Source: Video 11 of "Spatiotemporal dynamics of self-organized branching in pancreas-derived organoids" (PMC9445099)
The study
The authors embed single primary mouse pancreatic ductal adenocarcinoma (PDAC) cells in floating collagen I gels, let them grow into multicellular organoids over about 13 days, and film them at different ages to study cell movement, organoid shape and interaction with the surrounding matrix.

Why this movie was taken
It is part of the description of how organoids and the surrounding collagen affect each other at a later age, days 11 to 13 of culture. It shows part of one organoid, including a branch, in the gel. No drug treatment is stated. The cells are most likely from the Ptf1a-Cre; Kras-G12D mouse tumour line used for most of the paper, but the caption does not say. It is a single bright-field panel, one confocal slice, with no fluorescent marker. One image was taken every 25 min, for about 39.5 h (clock hh:mm:ss); playback is 20 frames per second. Scale bar 100 µm.

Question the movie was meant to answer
How, if at all, do the shape and position of the branch and the appearance of the nearby collagen change over this period?

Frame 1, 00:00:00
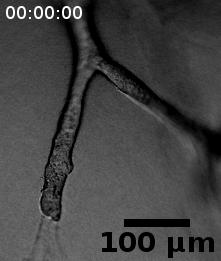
A branch here is a multicellular cord of pancreatic tumour cells, descended from one founder cell and packed together inside a collagen I network. The cells divide, hold onto one another, and grip and pull the fibres through adhesions coupled to actomyosin. Work on such organoids and other epithelia in collagen shows that this pulling can align and compact fibres, sometimes permanently. The matrix in turn guides and confines the cells, so branch shape reflects a balance of growth, cell movement, contractility and gel resistance. With no label, refraction at the tissue–gel boundary provides the contrast; individual cells, adhesions and forces cannot be read directly. The film asks whether, at days 11 to 13, the branch still advances, holds, thickens or retracts, and whether the collagen moves with it.

At the start, the organoid already has an established fork. One arm, about 30 µm wide and roughly 240 µm long from the fork, ends in a blunt, granular tip; the other joins thicker, out-of-focus tissue. The free arm has a small bulge on its flank, probably a cell or two pushing outward. Faint strands fan from its tip into the gel, most likely collagen aligned by earlier pulling, though thin cell protrusions are possible. Whether they are under tension now cannot be judged from one frame.

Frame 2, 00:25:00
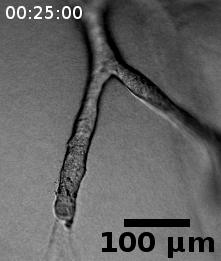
The branch holds its length and the organoid and gel are carried along together: fork, free arm, tip and the strands ahead of it all shift about 25 µm in the same direction, while the fork angle is nearly unchanged. A tip crawling through the matrix would have lengthened the arm or moved relative to its strands, and neither is clear here. Drift of the floating gel or of the stage is therefore the likeliest cause, although pulling elsewhere in the gel cannot be excluded.

On top of this shift, the cells make small local changes. The flank bulge is flatter, perhaps because its cell or cells drew back into line with the cord, and a small dark knob stands out more at one corner of the tip. It could be a cell protrusion or debris, and a slight focus change could contribute to both differences. The strands still fan from the tip, so the branch and its collagen remain associated.

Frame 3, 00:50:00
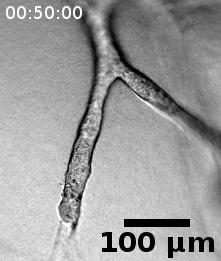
The branch keeps its form while the whole organoid is carried along again. The fork and tip both move about 7–9 µm in nearly the same direction, much less than the roughly 25 µm of the previous interval. The arm still measures about 230 µm from fork to tip, so the cells have neither advanced the branch nor retracted it measurably. A displacement that shrinks this quickly fits a floating gel settling after the start of imaging, though slow relaxation of the matrix is possible.

At the tip, the end cap looks rounder, and the dark knob at its corner is now drawn out into a short taper in line with one of the strands. It has travelled with the tip, so it is attached to it, which makes loose debris less likely. It is probably a cell extending along an aligned collagen bundle, but a focus change, which would also explain the crisper grain inside the cord, could exaggerate it. The strands remain joined to the tip.

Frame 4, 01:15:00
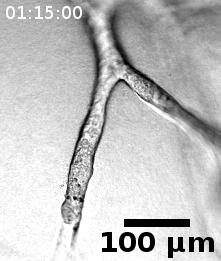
The branch is still holding its length while the organoid's displacement keeps dying away. The fork moves about 5 µm and the tip about 4 µm, in roughly the same direction, and the arm still measures about 230 µm to its rounded cap. The shift has fallen from 25 to 8 to 5 µm per interval, and the gel around the arm moves with the organoid, which strengthens the case for a settling gel over active migration.

The cap stays put, but the cells at its corner probe ahead. The dark taper, a short point 25 minutes ago, now runs about 25 µm past the cap, exactly along one of the two strands, darkest next to the cap and thinning outward. Such growth in under an hour fits a cell protrusion using the aligned bundle as a guide better than collagen alone. The other strand stays thin and pale, so it is more likely matrix. Both remain joined to the tip.

Inside the arm, dark granules that were scattered behind the tip now lie mostly in a row across the cord, setting off the end cap. The row could mark a boundary between the end cell or cells and those behind, but a small focus change could also bring it out. The overall brightening of the gel is probably illumination, so it is not evidence of collagen remodelling.

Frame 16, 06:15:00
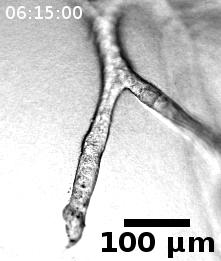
The free arm has begun to advance. Over five hours it lengthens from about 235 to 250–260 µm from fork to tip, and the tip gains roughly 20 µm on the gel beside it. The fork itself shifts about 15 µm, so drift continues but cannot explain the gain.

The advance comes in steps and follows the two strands. The dark taper first shortens into a knob, so it was at least partly a cell protrusion. A two-pronged end then appears at the tip; one prong lies along the other strand, which had kept its place in the gel until cells reached it. The cord fills in the space between the two lines, ending in one hooked point on that strand. The old rounded cap now forms a shoulder on the flank, so cells probably moved past it rather than pushing it forward. Such probing and pulling fits actomyosin-driven migration guided by collagen aligned beforehand, although growth behind the tip could contribute.

The row of granules has scattered, which weakens my reading of it as a boundary. The strands are no longer distinct because the new end covers much of them, and the gel has become so bright that faint fibres farther ahead could be hidden.

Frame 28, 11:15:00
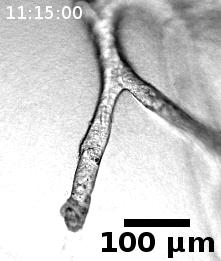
The free arm gives back the ground it had gained. From fork to tip it shortens from about 257 to 227 µm, while the fork moves only about 3 µm, so this is true retraction and not drift. Most of it takes place before about 09:35; the tip then holds. The cells first withdraw the hooked point, then the blunt end behind it. The flank shoulder stays almost in place, so shortening is concentrated ahead of it, where the cells now form a rounder, darker cap, probably more compact or thicker. Actomyosin contraction after loss of grip on collagen would explain this; death or shedding of leading cells is less likely, since no detached cells are seen.

In mammary organoids in collagen, the leading cells of branches also move back and forth (PMC8115695). Ahead of the withdrawn cap, faint broken streaks reappear about 25 µm apart, at the places in the gel where the two strands lay before the advance. The retreat therefore leaves marks that do not follow the cells, which favours collagen, although cell residue is possible. In the other arm, a rounded outline fades as granules rearrange, perhaps from cell movement or focus.

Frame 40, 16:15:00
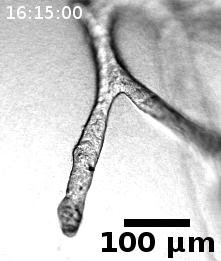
The free arm has stopped retracting, and its cells now reorganise without carrying the branch forward. It stays about 230 µm from fork to tip. Fork and tip both shift about 7–10 µm in similar directions, mostly drift; the tip's few extra micrometres are within measuring error. At the end, a small pale nub pushes forward by about 13:45, then rounds off, while the old flank shoulder merges into a smoother, club-shaped cap. Cell–cell adhesion and cortical tension probably pull the end cells into this compact form, with too little grip on the collagen to advance.

Behind the cap the cord narrows slightly, and a mid-arm bulge stands out again, perhaps as cells bunch there. Grain patterns keep changing there and at the fork, which fits cells shuffling inside a stable outline, though focus may contribute.

The gel shows no new remodelling. The streaks ahead of the cap have faded to a few specks, but the clearest speck keeps its place in the gel on the line of one earlier strand. It is probably a remnant of that strand or of material left along it, and the bright background could hide the rest.

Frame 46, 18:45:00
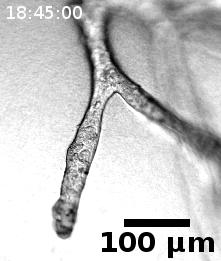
The free arm stays stalled while its cells keep rearranging inside it. It measures about 235 µm from fork to tip, unchanged within error. Fork, tip and a speck in the gel ahead of the cap all shift about 9–10 µm the same way, so the cells have not moved the tip measurably through the collagen.

Inside this steady outline, the mid-arm bulge broadens into a smoother swelling, probably as its cells settle into the cord. A dark granule just tipward of it fades and ends several micrometres nearer the cap, perhaps carried by a moving cell. Grainy texture spreads from the fork into the stem, replacing some of its smooth, pale look, and the fork's rounded inner edge becomes more pointed. Cell exchange between stem and arms could explain this, though focus may contribute. The cap stays compact.

Such shuffling without advance suggests that cell movements are not producing net forward traction at the tip. The nearby gel shows no clear remodelling.

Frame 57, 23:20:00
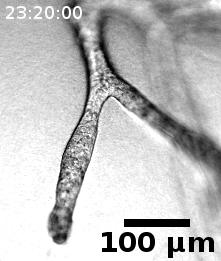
The free arm remains stalled, and its cells redistribute within the cord instead of extending it. It still measures about 235 µm from fork to tip. Fork, tip and the speck ahead of the cap shift about 8–12 µm in similar directions, so most of the displacement is again drift, and any advance of the tip past the speck is at most about 5 µm.

The mid-arm swelling loses its step on one flank and becomes a smooth spindle, perhaps a few micrometres wider, as its cells probably settle into a tighter, continuous packing. Division could add to this, but no dividing cell can be identified. The coarse outlines inside give way to finer grain. The dark granule on the opposite flank stands out again at about 22:05–22:55, then dims, so it comes and goes rather than being lost, probably by moving in and out of focus. The cap stays compact, with its end slightly narrower and more knob-like.

In the other arm, pale and dark patches keep changing beyond the fork, consistent with cells moving or changing depth, though no net direction can be read. The nearby collagen shows no clear remodelling, so internal motion and branch advance remain uncoupled.

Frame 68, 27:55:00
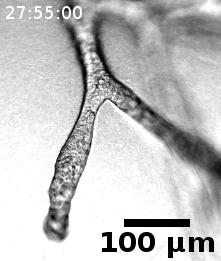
The free arm gives up a little more ground, mainly because its end cells draw in. From fork to tip it shortens from about 235 to 227 µm. The fork and the speck ahead of the cap drift the same way, but the tip does not follow them, so the gap to the speck widens by roughly 8 µm. The narrow knob at the tip blunts into the cap early on, and most of the dark material ends up at the cap's neck. Cortical tension with weak grip on collagen probably explains this, though some apparent shortening could come from the cap tilting out of focus.

Behind it, dark granules shift and small steps return on the spindle's flank, so its smoothing was temporary. In the other arm, rounded pale outlines appear beside the fork by 25:00 and extend farther along by the end. They may be cells, vacuoles or small lumens, the last a late feature reported for these organoids, but focus could contribute. The nearby gel shows no clear remodelling.

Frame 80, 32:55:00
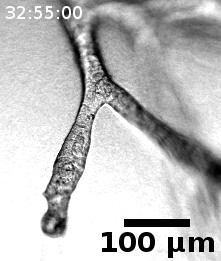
The free arm retracts again, and its end cells ball up into a rounder knob. It shortens from about 229 to 218 µm from fork to tip, with most of the tip's withdrawal over by about 30:25. The distance from fork to flank shoulder stays near 166 µm, so the loss lies beyond the shoulder. There the neck draws in slightly, the cap darkens and rounds up, and the shoulder sharpens into a small spike that persists. The spike may mark cells still gripping collagen while cortical tension pulls the end cells inward. The knob and neck also show in a projection through the depth of what appears to be the same branch, with nuclei stained (Supplementary Video 4), so the rounding is not just a tilt out of this slice.

In the other arm, the pale outlines beside the fork fade by 30:25. Cells shifting or changing depth would explain this, but small lumens are not excluded, since microlumens in these organoids can also deflate (PMC11269295). At the free arm's base, a curved outline condenses into a dark granule, perhaps a vacuole or dying cell. Coarser grain spreads into the stem, so cells probably keep exchanging there.

Ahead of the withdrawn cap, faint specks lie along two lines about a cap-width apart, one of them through the speck seen earlier. They keep their place in the gel, so they may mark the sides of a track left in the collagen, but they are too faint to show new remodelling.

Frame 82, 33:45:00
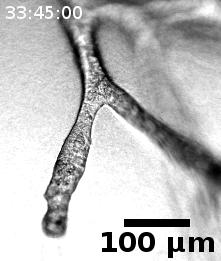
The free arm stops shortening, and its end cells begin to relax from the tight ball they had formed. The arm still measures about 217 µm from fork to tip, with fork and tip shifting only a micrometre or so. The cap loses some of its dark, rounded look and becomes squarer, with a shallower neck, while the spike on the shoulder blunts but stays in place. Lower cortical tension, or cells spreading back into the neck, could explain this; a slight tilt or focus change could too. The cells have not turned this relaxation into a new advance.

Behind the cap, a rounded outline in the swelling breaks into scattered granules, and a pale oblique line appears by a small new step on the flank, perhaps the edge of a shifting cell. The dark granule at the arm's base largely fades, so it is weak evidence for a dying cell. The two faint rows of specks ahead of the cap stay where they were, and the nearby gel shows no further change.

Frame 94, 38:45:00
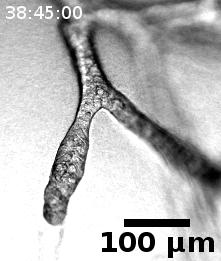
The free arm now retracts more steadily and further than in the last two retractions, and the gel keeps a trace of where it was. The arm shortens from about 217 to 192 µm from fork to tip, slowly until 35:25 and then continuously to the end. The end cells draw back, the neck between cap and shoulder fills out and the spike disappears, leaving one blunt club. Rounded outlines coarsen in the slightly wider swelling behind, probably because cells pack there as actomyosin pulls the end inward.

Ahead of the tip, the two faint rows of specks become clear broken lines, about as far apart as the cap is wide and within the arm's earlier reach. They lengthen back toward the cap as it withdraws, and they lie on nearly the same places in the gel as the two strands at the start. They probably mark the walls of a channel left in compacted collagen, which would mean lasting matrix deformation. In mammary organoids such a collagen cage keeps its shape even after detergent removes the cells (PMC8115695). Cell residue or retraction fibres are possible. The dark granule at the arm's base returns by 34:35, so its fading was probably a focus effect.

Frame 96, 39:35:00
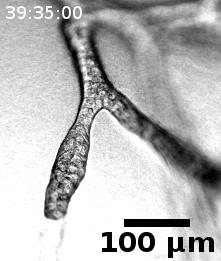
The free arm is still retracting as the film ends, with no sign of stalling. It shortens from about 192 to 184 µm from fork to tip in 50 minutes, at least as fast as over the previous few hours, while the fork barely moves. The end cells draw back into a squarer, blunt cap, and the notch between cap and swelling smooths out. Rounded outlines and granules rearrange through the swelling and cap, consistent with cells packing inward under actomyosin tension, though sharper focus at the end contributes.

The two lines ahead of the tip stay in place as it withdraws, and one now reaches back to the cap's corner through newly vacated space. This fits the wall of a channel left in compacted collagen, though a retraction fibre still tethered to the cap is possible. After its early advance to about 257 µm, the arm ends well below its starting length of about 240 µm, so the branch is reversible even if its track in the gel is not.

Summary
The branch is a cord of adherent pancreatic tumour cells in collagen. Its length should depend on cell movement, growth, contractility, grip on the fibres and gel resistance; none of these was labelled. In the first 75 min, the free arm holds at about 235 µm while organoid and gel drift together, and a protrusion extends along one of two strands ahead of the tip. The arm then advances stepwise to about 257 µm by 06:15, filling the space between the strands, and loses that gain by 11:15. From then to about 23:20 it is nearly stalled at 230–235 µm, creeping forward by at most about 10 µm in the gel, while its grain and bulges keep rearranging, probably because cells shuffle within the cord. Retraction resumes by 27:55. By 32:55 the end cells have balled into a dark knob and the arm measures about 218 µm. After a brief pause, it shortens to 184 µm by 39:35 and becomes a thick, blunt club. Actomyosin contraction with weakening grip is the likeliest cause, but forces were not measured. Two lines remain in the gel ahead of the withdrawing tip.

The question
The movie answers most of this. The branch's changes are clear: compare 01:15, 06:15, 18:45, 32:55 and 39:35. It advances briefly, then retracts about 50 µm below its starting length and thickens. Organoid and gel also drift about 50 µm after 01:15, but the tip's loss is the same, about 50 µm, when measured against the gel itself. The collagen answer is weaker. Paired lines ahead of the tip at 00:00 and 01:15, the faint marks in between, and the lines from 38:45 to 39:35 lie on nearly the same places in the gel, within a few micrometres, so the track stays while the cells leave. The authors' title for this video calls it a plastically deformed collagen path. Unlabelled bright-field alone cannot distinguish collagen from residue or retraction fibres, and the bright background hides faint fibres for much of the film.

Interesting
First, the arm's early advance fills the space between two lines that already extend beyond its tip at the start. It may have re-entered a channel made before filming; confidence is moderate. In other samples, collagen imaged after detergent treatment (Supplementary Video 15) shows a dense sheath around a thickening branch, with fibres running ahead of it. Earlier filming of this branch with collagen reflection would test the idea.

Second, the arm shortens while its middle widens from roughly 36 to 50 µm, yet its base stays narrow. If its cross-section is round, its volume stays within about 10% of the value at 01:15 through most of this, so cells already present probably pile up in the middle; growth or exchange with the stem could balance out unseen. Nuclear tracking in three dimensions and a division block would separate these.

Third, at 32:55 the end cells round up beyond a neck, while a spike persists on the shoulder behind. The knob also appears in a projection of what looks like the same branch (Supplementary Video 4), so its shape is real. Grip may fail at the tip before the flank; confidence is low. Labelled paxillin and myosin with collagen imaging, plus local laser cuts, would test it.

